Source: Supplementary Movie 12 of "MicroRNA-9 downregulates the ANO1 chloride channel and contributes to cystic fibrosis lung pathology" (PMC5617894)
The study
The authors study the chloride channel ANO1 in cystic fibrosis (CF) airways and test an oligonucleotide, a target site blocker (TSB), designed to stop the microRNA miR-9 from binding the ANO1 messenger RNA. Tests are done in cultured airway cells and in CF mice.

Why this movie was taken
It is the control recording of a bead-tracking assay of mucus dynamics on mouse trachea examined ex vivo. The mouse is a male F508del-CFTR CF mouse (Cftr tm1Eur), given control TSB by intranasal instillation, once a week for two weeks; tracheae were collected seven days after the last dose. Fluorescent 1 µm beads were placed on the trachea to report movement at its surface. Single greyscale panel with black side borders; no clock, label or scale bar is visible in the supplied frames. The file description states a 63× objective and 250 frames per second; the real time between the frames of this file is not confirmed. A companion movie shows a mouse given ANO1 TSB.

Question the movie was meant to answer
Do beads on the trachea of a control-treated CF mouse move, and if so, how fast and in what direction?

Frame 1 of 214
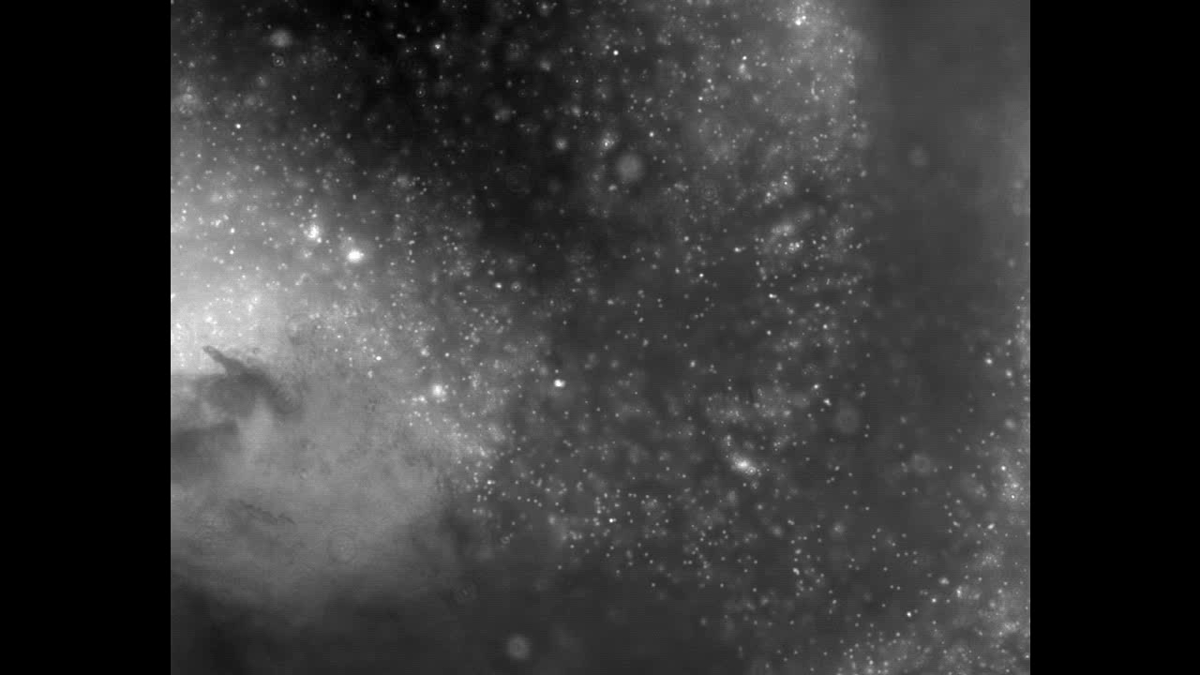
The tissue is the inner surface of a trachea from a CF mouse, where ciliated cells normally beat in coordinated waves and sweep mucus toward the larynx. That transport needs a hydrated surface: chloride leaves the epithelial cells through CFTR and the calcium-activated channel ANO1, and water follows, keeping the layer around the cilia fluid and the mucus loose enough to move. F508del-CFTR misfolds and largely fails to reach the apical membrane, so ANO1 is a possible alternative route. The control TSB should leave miR-9 free to bind ANO1 mRNA and restrain its expression, so this recording is the baseline for the treated mouse.

Neither cilia nor mucus is resolved here; the 1 µm beads stand in for them. Most beads lie singly, as sharp points, while a few bright clumps may be beads stuck together or caught in mucus. Blurred discs and rings are beads at other depths, so the beads span uneven tissue or a thick liquid layer, and the bead-poor areas need not lack mucus. The dark, irregular structure at one edge is probably a tissue fold or debris. Beads show no streaking, but one short exposure cannot tell stalled from moving mucus; that depends on whether beads and clumps change position in later frames.

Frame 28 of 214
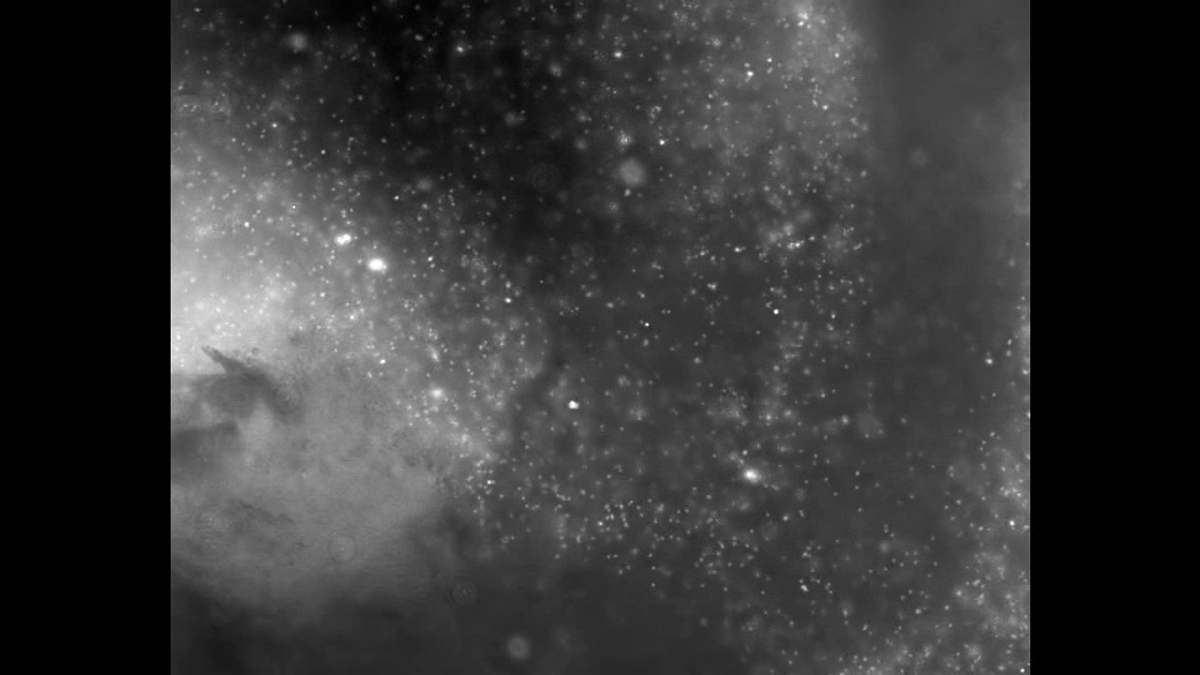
The fluid or mucus over part of this trachea carries its beads a short way, nearly stalls and then recoils. Two neighbouring bright clumps and a third farther from the dark fold travel in roughly the same direction, away from the fold, by about one or two clump widths, most of it by about frame 10. They edge on until frame 20, slip back together by about one clump width by frame 25, which is half the pair's gain, and regain most of that by frame 28.

Another clump and the dark fold stay put, so stage drift cannot explain the movement. The fixed clump probably sits on the tissue or in anchored mucus. Neighbouring single beads also wander apart at random, their spread growing in proportion to elapsed frames; this is how beads behave in a simple viscous liquid, whereas 1 µm beads in concentrated, CF-like mucus are increasingly held back (PMC3928107). Most single beads therefore probably float in liquid above or between any gel.

A shared recoil could still come from cilia tugging on tethered mucus that drags this liquid, or from liquid sloshing after bead placement. The larynx end is not identified and timing is unconfirmed, so this is not yet evidence of directed clearance.

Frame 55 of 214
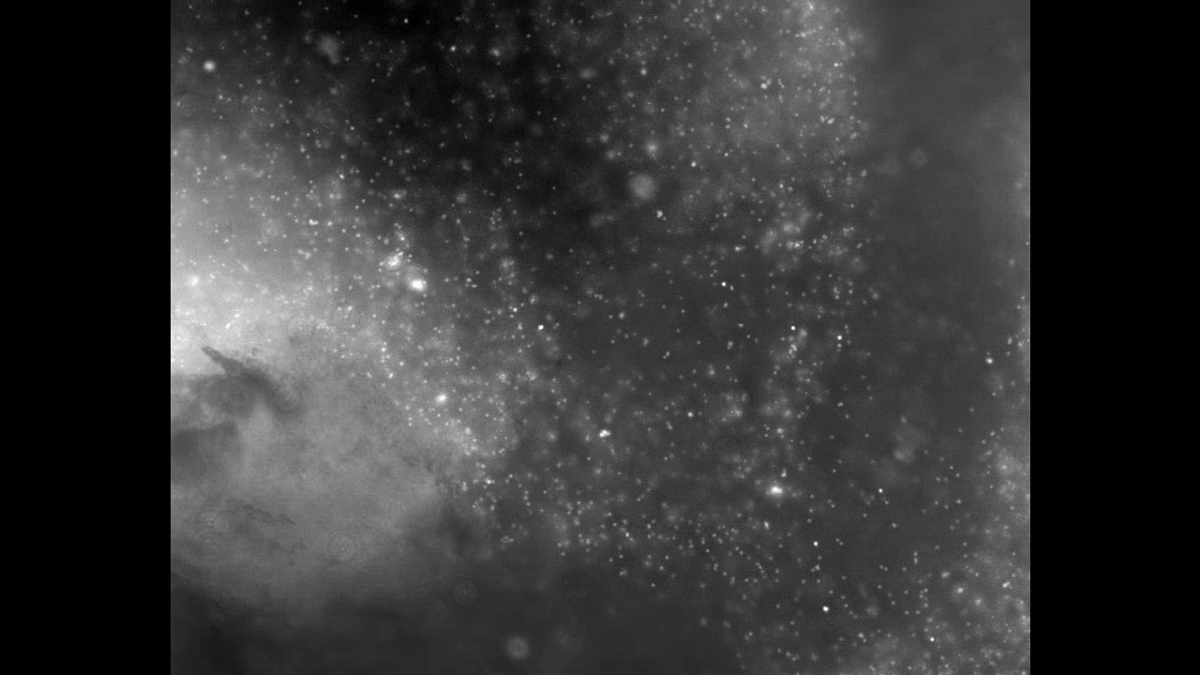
The mobile layer of fluid or mucus starts moving again, so residual bead-placement flow that simply dies away no longer fits well. The paired clumps creep until about frame 37, advance a little, pause around frames 41–46, then speed up through frame 55, covering roughly two to three clump widths in the same direction as before. Clumps farther from the fold start and slow nearly in step with them, suggesting a shared drive or a connected layer. Cilia intermittently overcoming tethered, viscous mucus could probably do this, as could renewed bulk flow across the preparation.

The paired clumps draw closer, and the trailing one appears as separate spots, so neighbouring material does not move as one rigid raft; shear or changing depth may contribute. The clump nearest the fold barely shifts, while the fold itself and some beads elsewhere stay fixed. Transport is therefore uneven, not abolished, in this control CF trachea.

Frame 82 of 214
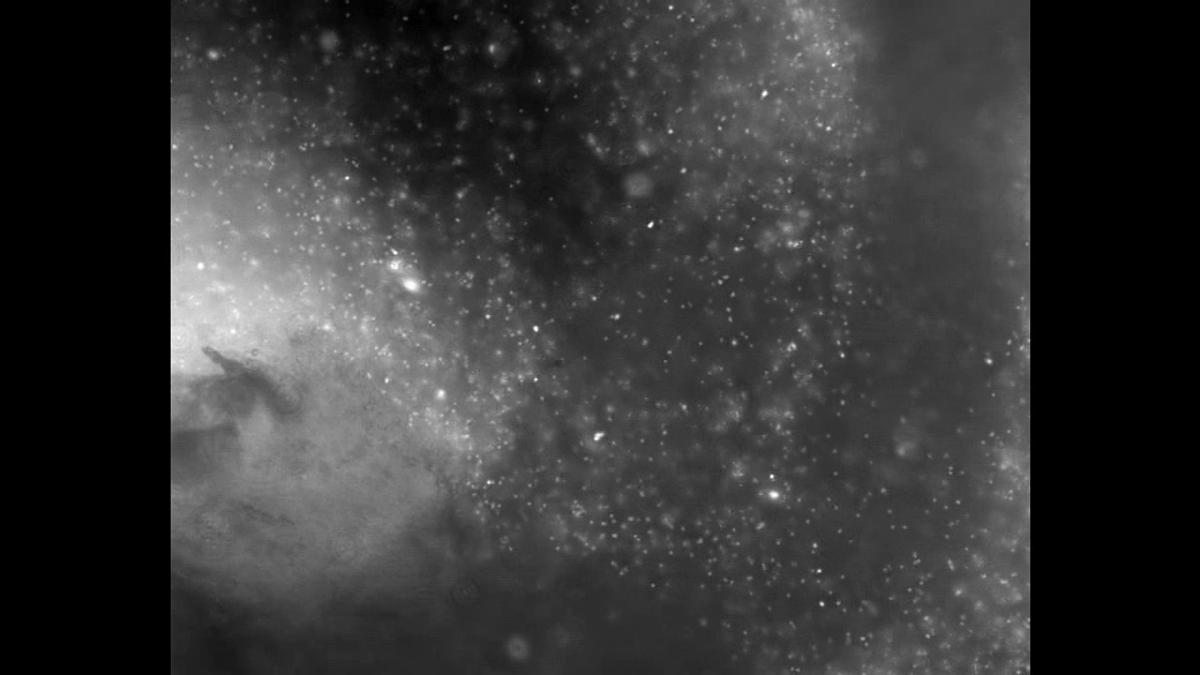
The mobile layer reverses in two sharp steps, so part of the preceding forward surge was not lasting transport. The paired clumps peak at about frame 56, jump back toward the fold by frame 58, recover slightly, and jump back again between frames 62 and 63. With a slow drift to about frame 73 they lose rather more than one clump width, then regain about half of it by frame 82. Clumps farther away make the same two jumps: the nearer one falls back slightly more than the pair, the far-downstream one less. The clump nearest the fold barely shifts and the fold stays still. This weakens the earlier reading of cilia intermittently winning net forward movement.

Each jump is several times faster than the forward creep. Neighbouring beads are reshuffled across these jumps about as much as over two or three ordinary frames, so some frames may be missing there, but the shared reversal remains real.

A tethered viscoelastic layer recoiling when the ciliary drive eases could behave this way. Liquid sloshing across the preparation could do so equally well, and suits beads that wander freely past one another. The beads in this control CF trachea are moving, but over this interval with almost no net progress.

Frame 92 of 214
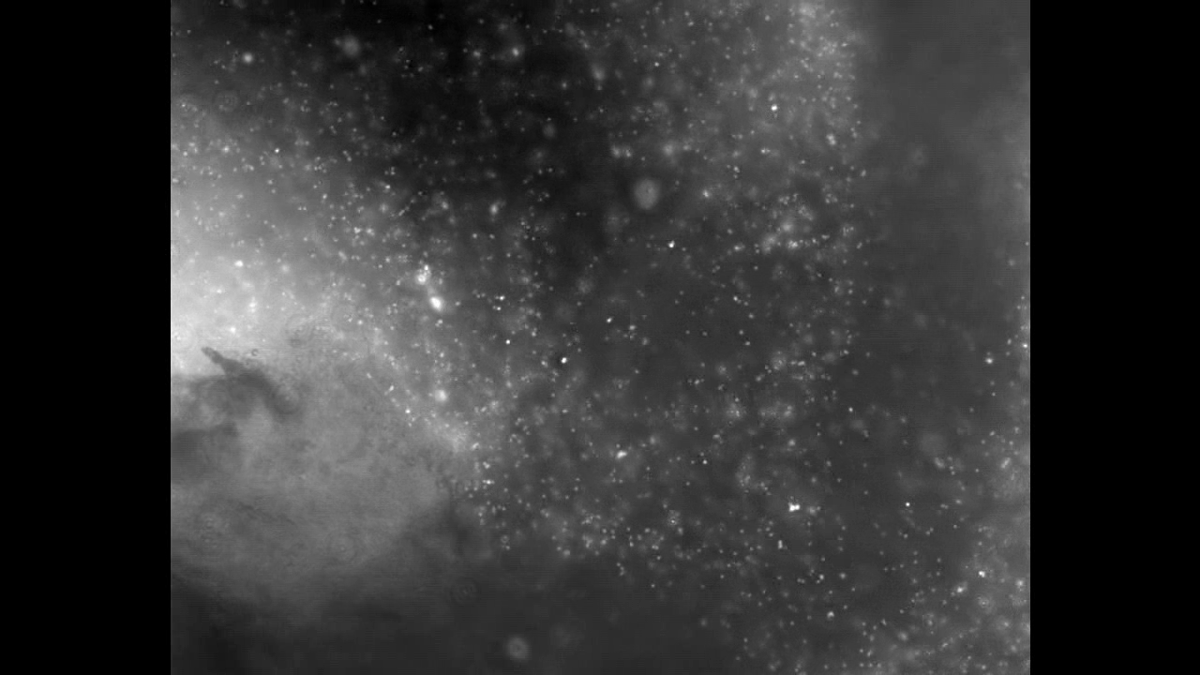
The mobile layer carries its beads forward again, this time without a visible pause. The paired clumps move about two clump widths away from the fold, more than making up the earlier recoil, so transport in this control CF trachea proceeds by advance and partial return with some net gain, rather than pure rocking.

Clumps farther away now travel almost as far as the pair, so the drive is spread across much of the preparation. The path is curved: beads upstream of the pair pass almost straight across above the fold, while those near and beyond the pair turn increasingly sideways. The pair also rotates slightly, which suggests shear. The clump nearest the fold and a bead at the far margin remain fixed, probably on tissue or anchored mucus.

Coordinated cilia pulling a partly tethered layer could produce this, but so could bulk liquid steered by uneven tissue; such broad, smooth coupling does not favour cilia over bulk flow.

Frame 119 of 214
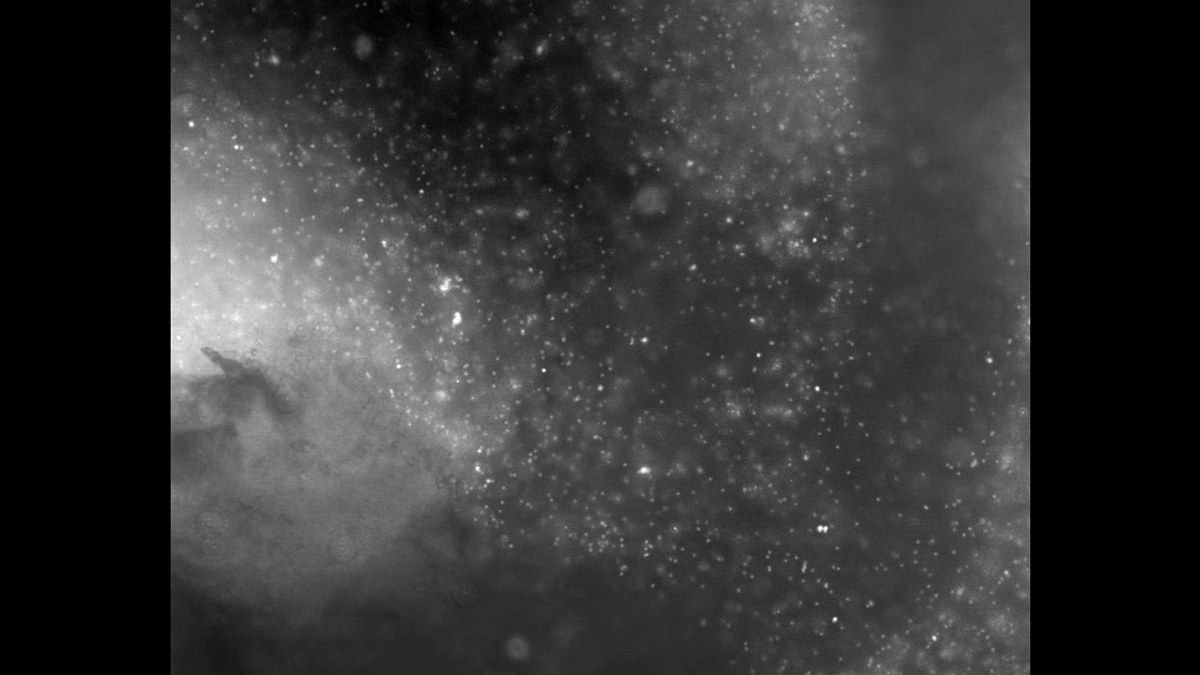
The mobile layer keeps advancing to about frame 95, snaps back in a single frame step, then advances again, so this control CF trachea keeps ratcheting its beads forward rather than simply rocking them. The paired clumps lose nearly one clump width between frames 95 and 96, recover by about frame 110 and end between one and a half and two clump widths beyond their frame 92 position. The jump is as large as either of the two earlier ones, but it is not repeated. As in those jumps, neighbouring beads reshuffle more than usual, so a few frames may be missing there.

The clump nearest the fold and the fold itself stay fixed, while clumps farther away advance as far as the pair or farther. The pair's spacing widens slightly, reversing its earlier narrowing, so the material between them is fluid or deformable. Large defocused discs recoil and advance in step with the pair but travel less, so speed probably varies with depth as well as location.

Stored strain in elastic, incompletely tethered mucus would fit a sudden partial recoil. Pulsing bulk liquid could also produce it, so the source of the drive remains unresolved.

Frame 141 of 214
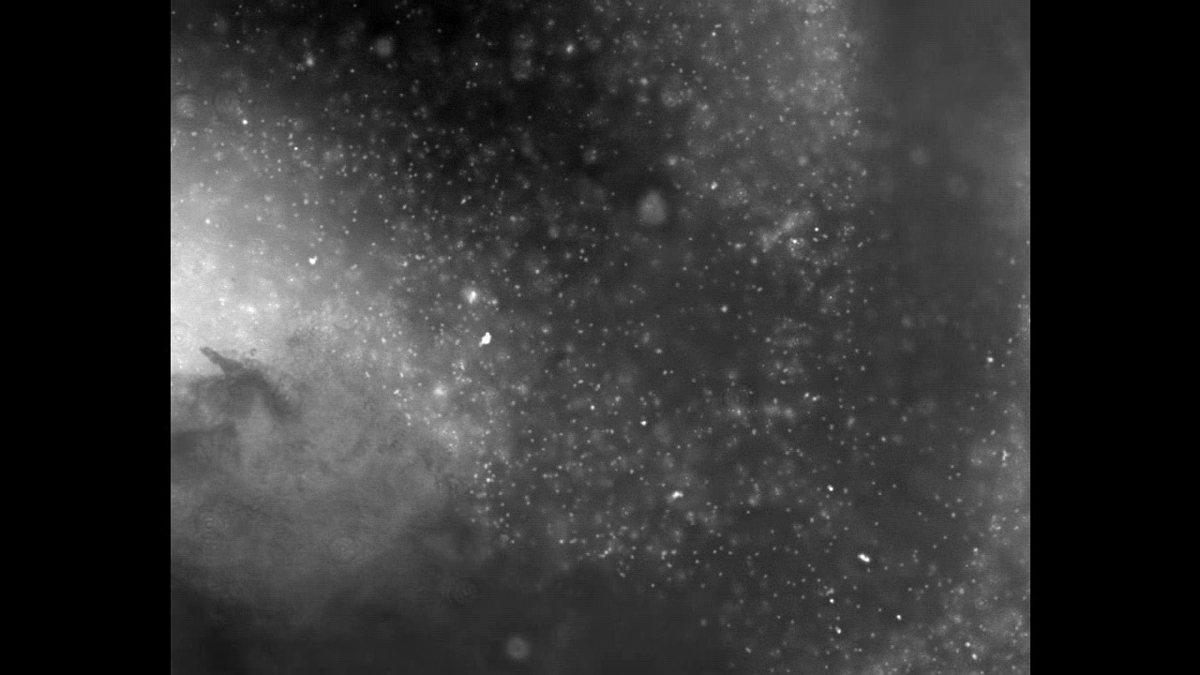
The mobile layer makes one of its larger net advances so far, without a clear recoil, so this control CF trachea is still shifting beads, but unsteadily. The leading clump of the pair moves away from the fold by about three-quarters of the distance that separated the pair at the start, or a little over two clump widths. Nearly all of this is done by about frame 135, after which it almost stalls. Clumps far upstream and downstream slow nearly in step, again pointing to one broad drive.

The layer deforms as it travels: material well upstream and a clump far downstream go more than one and a half times as far as the trailing clump, and the pair spreads further apart. The clump nearest the fold and a far-margin bead stay fixed, and a large defocused disc barely shifts while another blurred body comes to overlap it. Drag from anchored mucus or tissue probably holds back nearby material. Cilia could be loading an elastic layer until it resists, but a pulse of bulk liquid fading away would look similar.

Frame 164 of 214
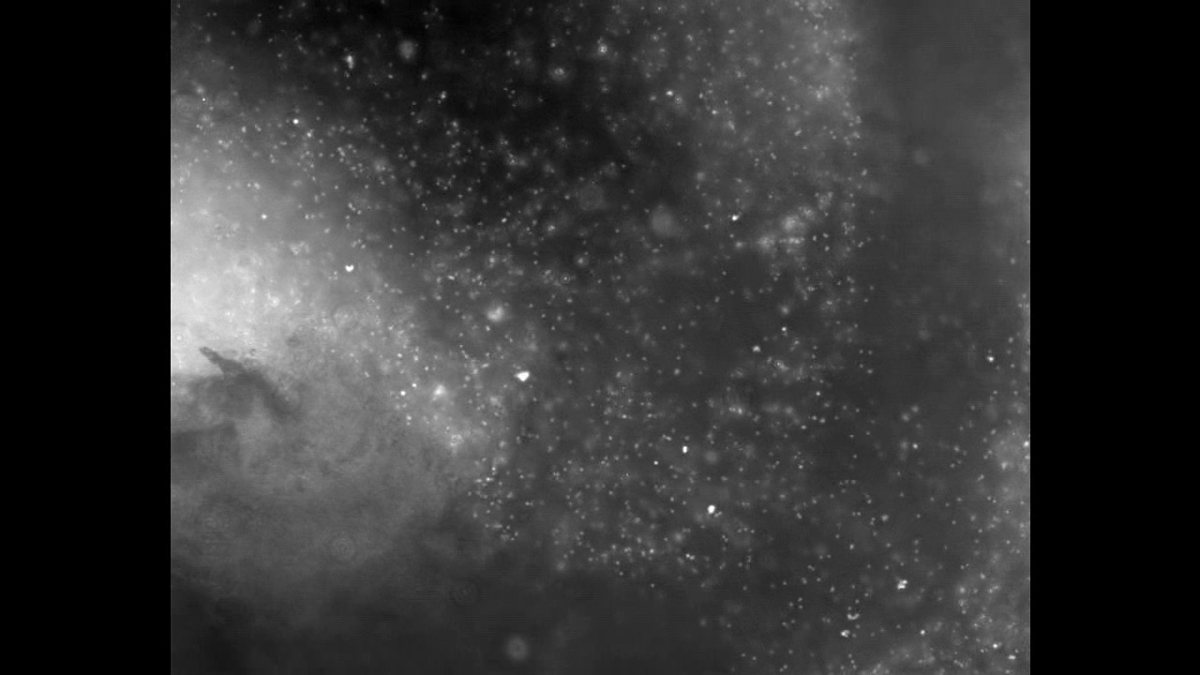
The mobile layer starts up again from its near-stall, so this control CF trachea's drive is intermittent rather than spent. The leading clump of the pair creeps at first, gathers speed, slips back slightly between frames 153 and 154, then moves fast up to frame 164. Clumps upstream and downstream share that small recoil, about a quarter of a clump width, and all recover it within a few frames. A single fading pulse of bulk liquid, which could explain the last slowdown, now needs to be a repeated one; cilia working against elastic mucus still fits, but is not proven.

The layer also keeps shearing. The leading clump covers well over one and a half times the trailing clump's distance, so their gap widens by about half. The trailing clump blurs at the end, probably because it drifts to another depth, and a far-downstream clump changes orientation and looks like separate spots. The clump nearest the fold and a far-margin bead still hold, so mobile material slides past tissue or anchored mucus.

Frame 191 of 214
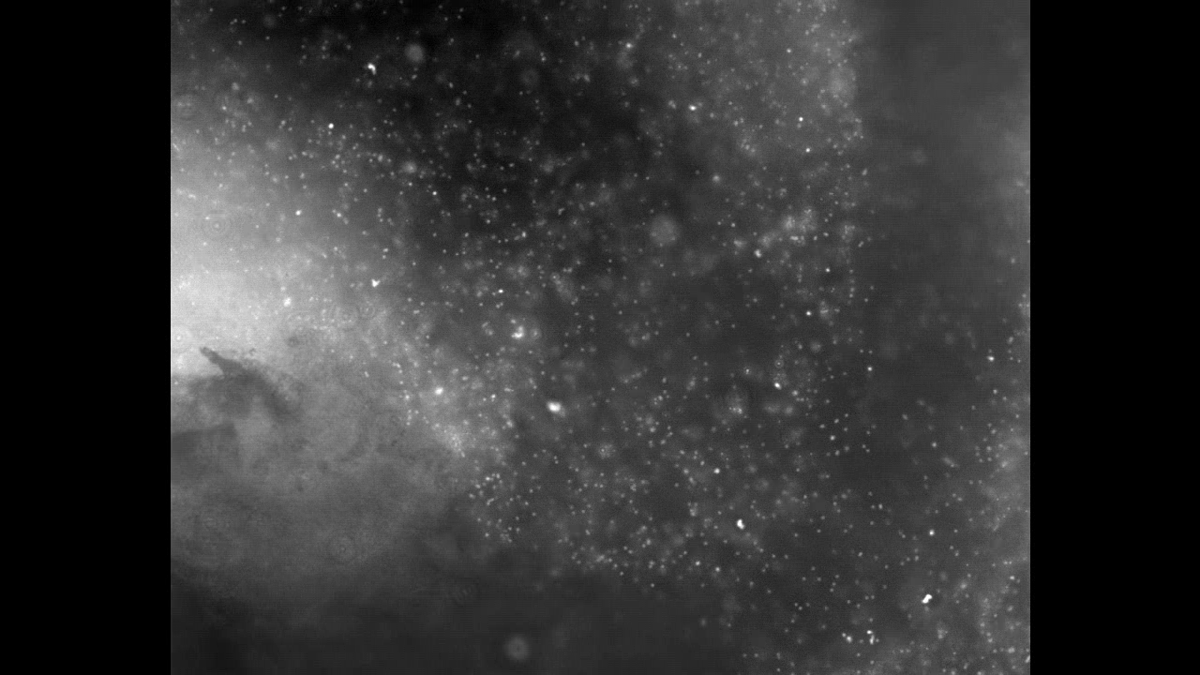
The mobile layer now moves in short surges broken by a recoil, making pulsed drive more likely than one steady push. The pair's leading clump advances to about frame 169, slows, and advances again to about frame 179. It then slips back by about half a clump width by frame 183, holds until about frame 187 and surges once more, ending about three clump widths farther from the fold.

The recoil is widespread but graded: beads upstream slip back most, the leading clump about half as far, and clumps downstream only slightly, and most transport is kept. The trailing clump again covers only about two-thirds of the leader's distance; it sharpens as the leader softens, probably from changes in depth. The clump nearest the fold, a far-margin bead and one defocused disc stay fixed, while other discs creep.

These surges are unlikely to be single ciliary beats. Neighbouring beads drift apart far too much per frame for 1 µm spheres wandering passively in liquid for 1/250 second, unless something stirs them, and the companion trachea recording carries a clock that advances about one second per new image. Cilia loading partly anchored mucus could produce slower surges, and pulsing bulk liquid remains equally possible.

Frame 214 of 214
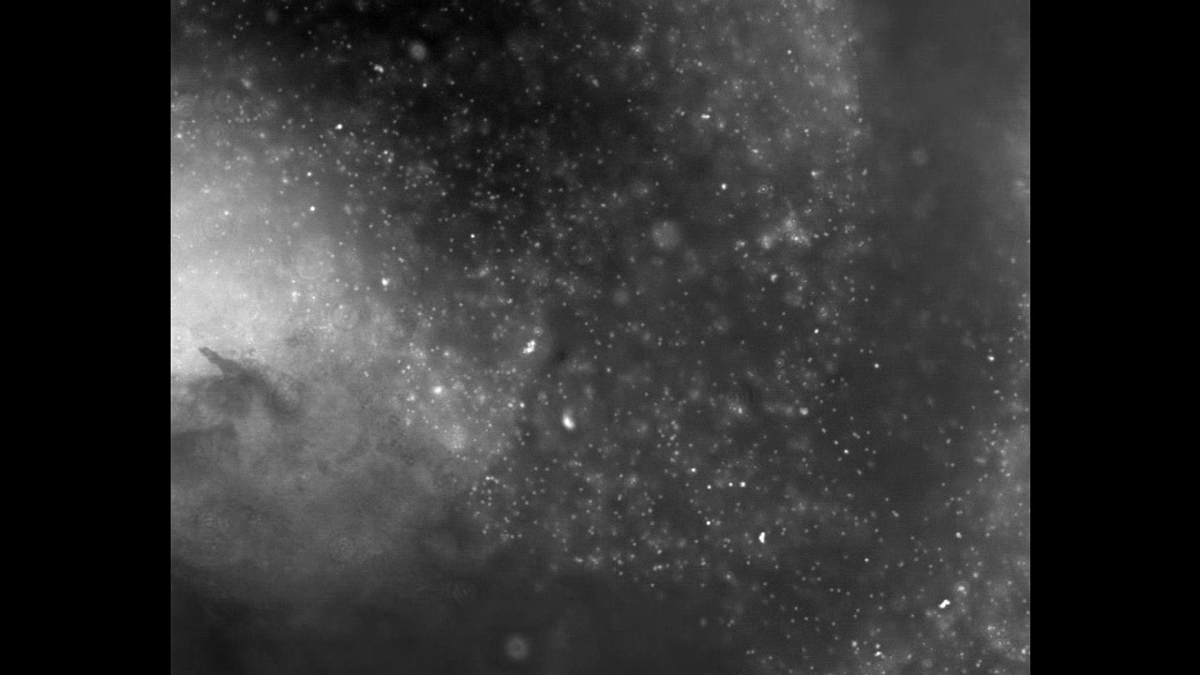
The mobile layer edges forward, recoils sharply, then regains ground in two stages, so the recording ends with this control CF trachea still moving beads in pulses. The leading clump of the pair and clumps upstream slip back together between frames 192 and 193, the leader by well over half a clump width. As in the previous recoil, the far-downstream beads join in least. The leader rebounds by frame 199, pauses to about frame 203, then advances again, a net gain of about one and a half clump widths.

Beads upstream regain less and end with about half the leader's gain, so strain shifts between regions. The trailing clump resolves into several beads and the leader turns, probably as shear rotates them. The clump nearest the fold and a far-margin bead still hold.

Across the movie, beads make net progress away from the fold, unevenly and with partial recoils. Pulsed bulk liquid or cilia working through partly anchored mucus could each drive this. The single beads still wander freely relative to their neighbours, so they ride mostly in liquid rather than being locked in a gel. Without a confirmed scale, timing or larynx end, exact speed and correct clearance direction remain unknown.

